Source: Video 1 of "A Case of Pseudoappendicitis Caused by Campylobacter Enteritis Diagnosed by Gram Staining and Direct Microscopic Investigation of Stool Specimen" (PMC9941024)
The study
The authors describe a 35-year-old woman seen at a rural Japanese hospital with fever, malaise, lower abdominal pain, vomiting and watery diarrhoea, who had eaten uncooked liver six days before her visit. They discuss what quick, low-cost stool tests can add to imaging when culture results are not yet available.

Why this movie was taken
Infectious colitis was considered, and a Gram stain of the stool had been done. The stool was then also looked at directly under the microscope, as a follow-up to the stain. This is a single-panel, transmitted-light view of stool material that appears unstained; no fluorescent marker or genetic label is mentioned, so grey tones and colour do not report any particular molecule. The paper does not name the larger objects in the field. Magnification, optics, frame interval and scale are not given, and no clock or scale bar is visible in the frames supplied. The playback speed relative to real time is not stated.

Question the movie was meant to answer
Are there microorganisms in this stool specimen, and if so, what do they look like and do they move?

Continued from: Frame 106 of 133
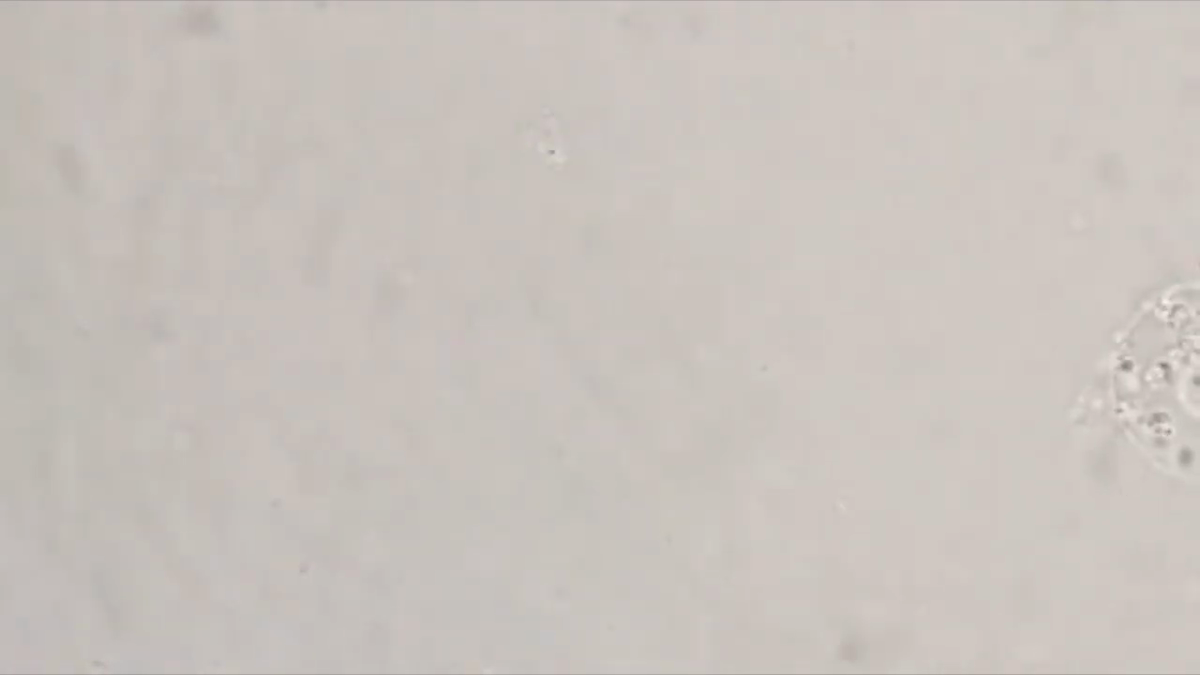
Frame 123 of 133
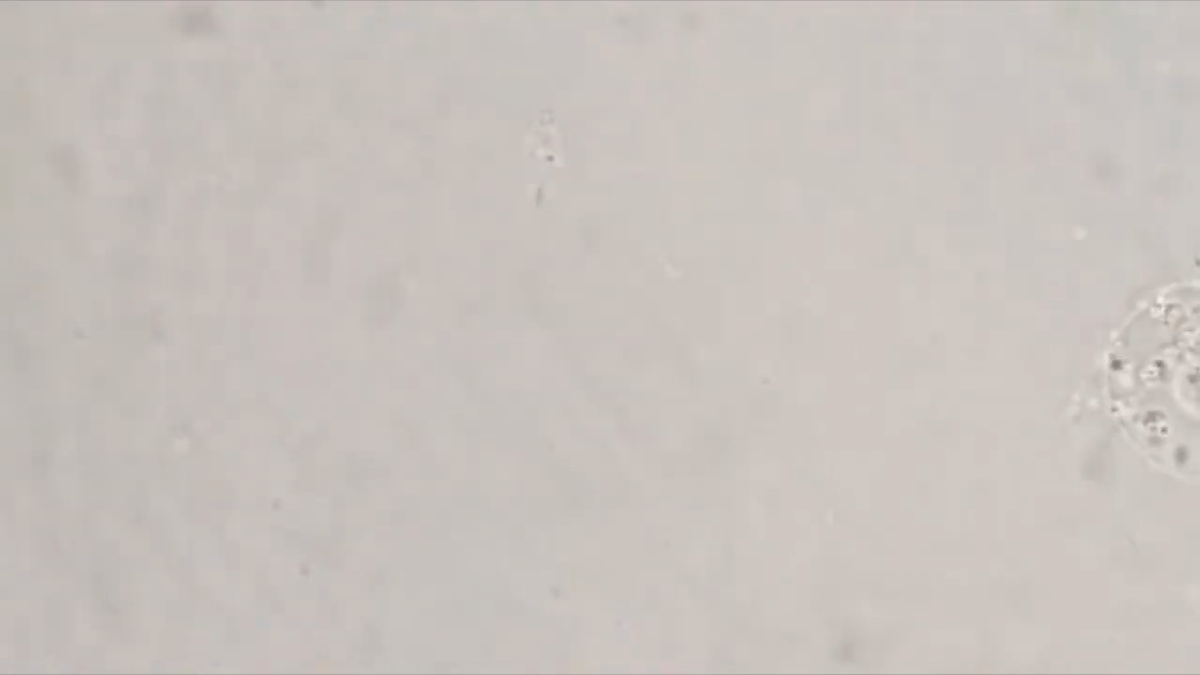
Two rods, probably bacteria, now make the clearest swimming-like runs so far. Near the far edge of the field, a dark rod barely moves at first, then travels about four to five body lengths in nine frames, almost straight and with its axis near its path, and leaves the view. Far-side specks nearby hardly shift, so simple drift cannot carry it, and Brownian motion would rarely give so straight a run. The small dark body that left the large granular body's rim also returns, now lengthened into a thin rod. It moves on by about three lengths, pausing midway, its axis near its path; specks drift roughly the same way but much less. Swimming is probable for the first rod and plausible for the second. There is no reversal or corkscrewing, and no spiral is safely resolved.

A third dark rod emerges at the loose clump's edge, holds nearly still, then moves off by about one body length, which Brownian motion could also do. If it merged with the clump earlier, their contact was loose.

The large body shifts steadily by a fraction of a rod length, its rim, granules and adjoining fragments together. Blurred bodies on the far side shift by a similar amount, so this is passive stage or camera movement, not crawling.

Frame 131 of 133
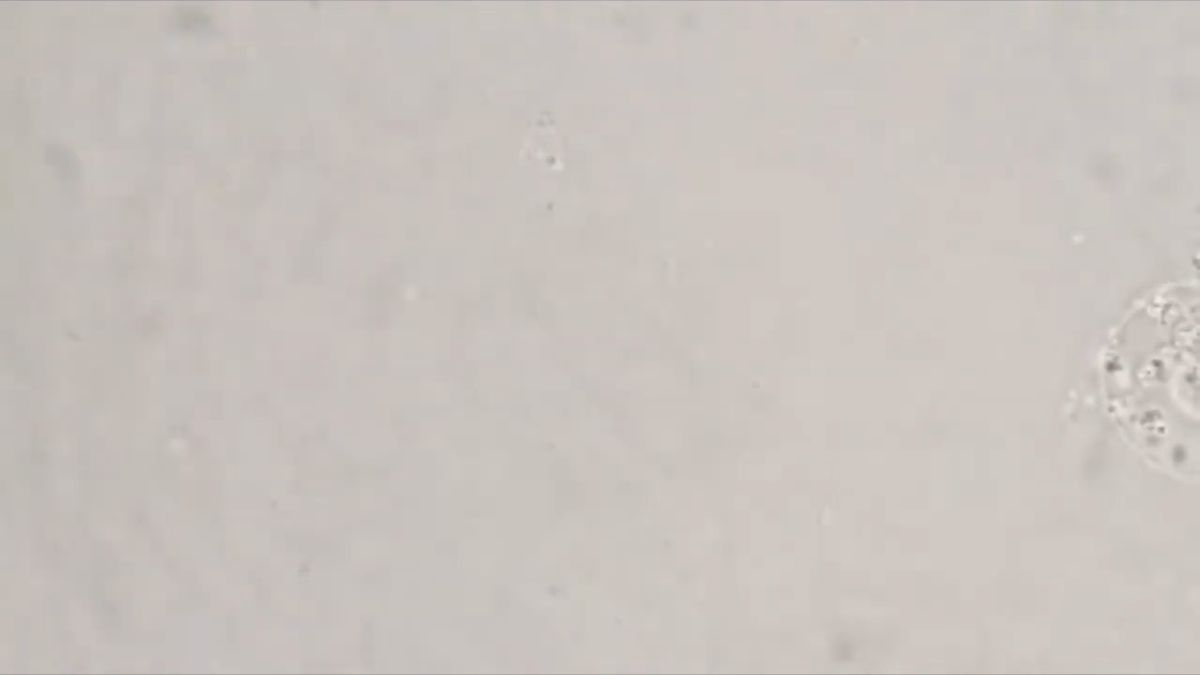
The dark rod that left the loose clump stops making headway and probably tumbles instead, which weakens the case for sustained swimming by this cell. It first moves on by a little less than its own length, then stalls while its long axis swings from upright to the opposite slant. It finally creeps sideways and shrinks to a dot, as a rod would if it turned end-on. Its sideways shift runs against the slight drift of the clump, so flow alone does not explain it; Brownian motion or weak, unsteady propulsion could.

The thin rod below the large granular body behaves differently. It keeps its heading for about one more body length, farther from that body, and then fades, probably out of focus. That extends its directed track and keeps weak swimming plausible for it.

In open fluid, the pale oblique streak fades, and elsewhere a bright body appears, lengthens briefly and becomes compact almost in place. It probably came into focus and tilted. Neither shows a swimming track or a resolvable spiral.

The large granular body shifts a little farther toward the open fluid, and blurred far-side bodies shift the same way. This again fits passive stage or camera movement rather than crawling, and its rim and granules keep their arrangement.

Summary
The diarrhoeal stool film holds sparse bacterium-sized bodies in fluid, a loose clump (the small pale body) and a large granular body, probably a leukocyte or shed epithelial cell. No clock is shown, so times are frames. Up to frame 35, a probable rod beside the clump turned and jittered with little net travel, as water molecules would make it do. From frames 36 to 66, another rod moved about six body lengths away from the large body in an almost straight line, against the slight drift of its neighbours; a second rod also moved against drift from about frame 48. Shared fading at frame 68 and recovery at 69 reflected focus. From frames 69 to 86, a rod outran the drift it moved with. At frames 109–118, a rod near the far edge ran four to five lengths and left the view. A small dark body left the large body's rim by frame 97, paused, and moved on as a thin rod until 127. A rod left the clump by frame 123, then stalled and turned by 131. The large body kept its granule arrangement; its late shift, shared by distant blurred bodies, was passive stage or camera movement.

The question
The movie answers partly. Microorganisms are probably present: several bodies look like short rods that change apparent length and angle as they tilt, as in frames 27–35 and 123–131. Many only jostle or drift, but a few probably swim. The best evidence is the straight tracks at frames 36–66 and 109–118, each aligned with the rod and not explained by simple drift; flow differing with depth cannot be fully excluded. C. jejuni typically darts, in repeated short runs and reversals (PMC7332011); here no clear reversing run or corkscrewing is seen. No spiral is resolved; the kinked outline at frames 103–105 faded at 106 and is unreliable. Without scale or time, speeds cannot be given. The movie therefore cannot identify Campylobacter or exclude it, and gives no support for a crawling amoeba.

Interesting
1. The clump drifts and its dots regroup: a level row at frame 86, a more triangular group by 131. It may be bacteria loosely held in mucus, which a rod can join or leave. Confidence is low to moderate, because tilt and focus also alter its outline. Mucin and DNA stains with depth-resolved imaging could test this.

2. The large body's granules keep their places while rods outside jostle. Its cytoplasm may be gelled or crowded enough to restrain them, in a resting, dying or fixed cell. Its visible part spans about ten rod lengths, so a large cell such as a macrophage or epithelial cell may fit better than a neutrophil, but there is no scale. Confidence is moderate for the still granules, low for the cause. A viability dye, nuclear stain and longer recording on a warm stage could test this.

3. Small bright bodies beside the large body's rim stay with it from frame 1 to 131, even during its late shift. They could be membrane blebs, attached bacteria or trapped debris. Confidence in the association is moderate, in attachment low. Membrane and bacterial DNA stains, with gentle flow, could separate these.

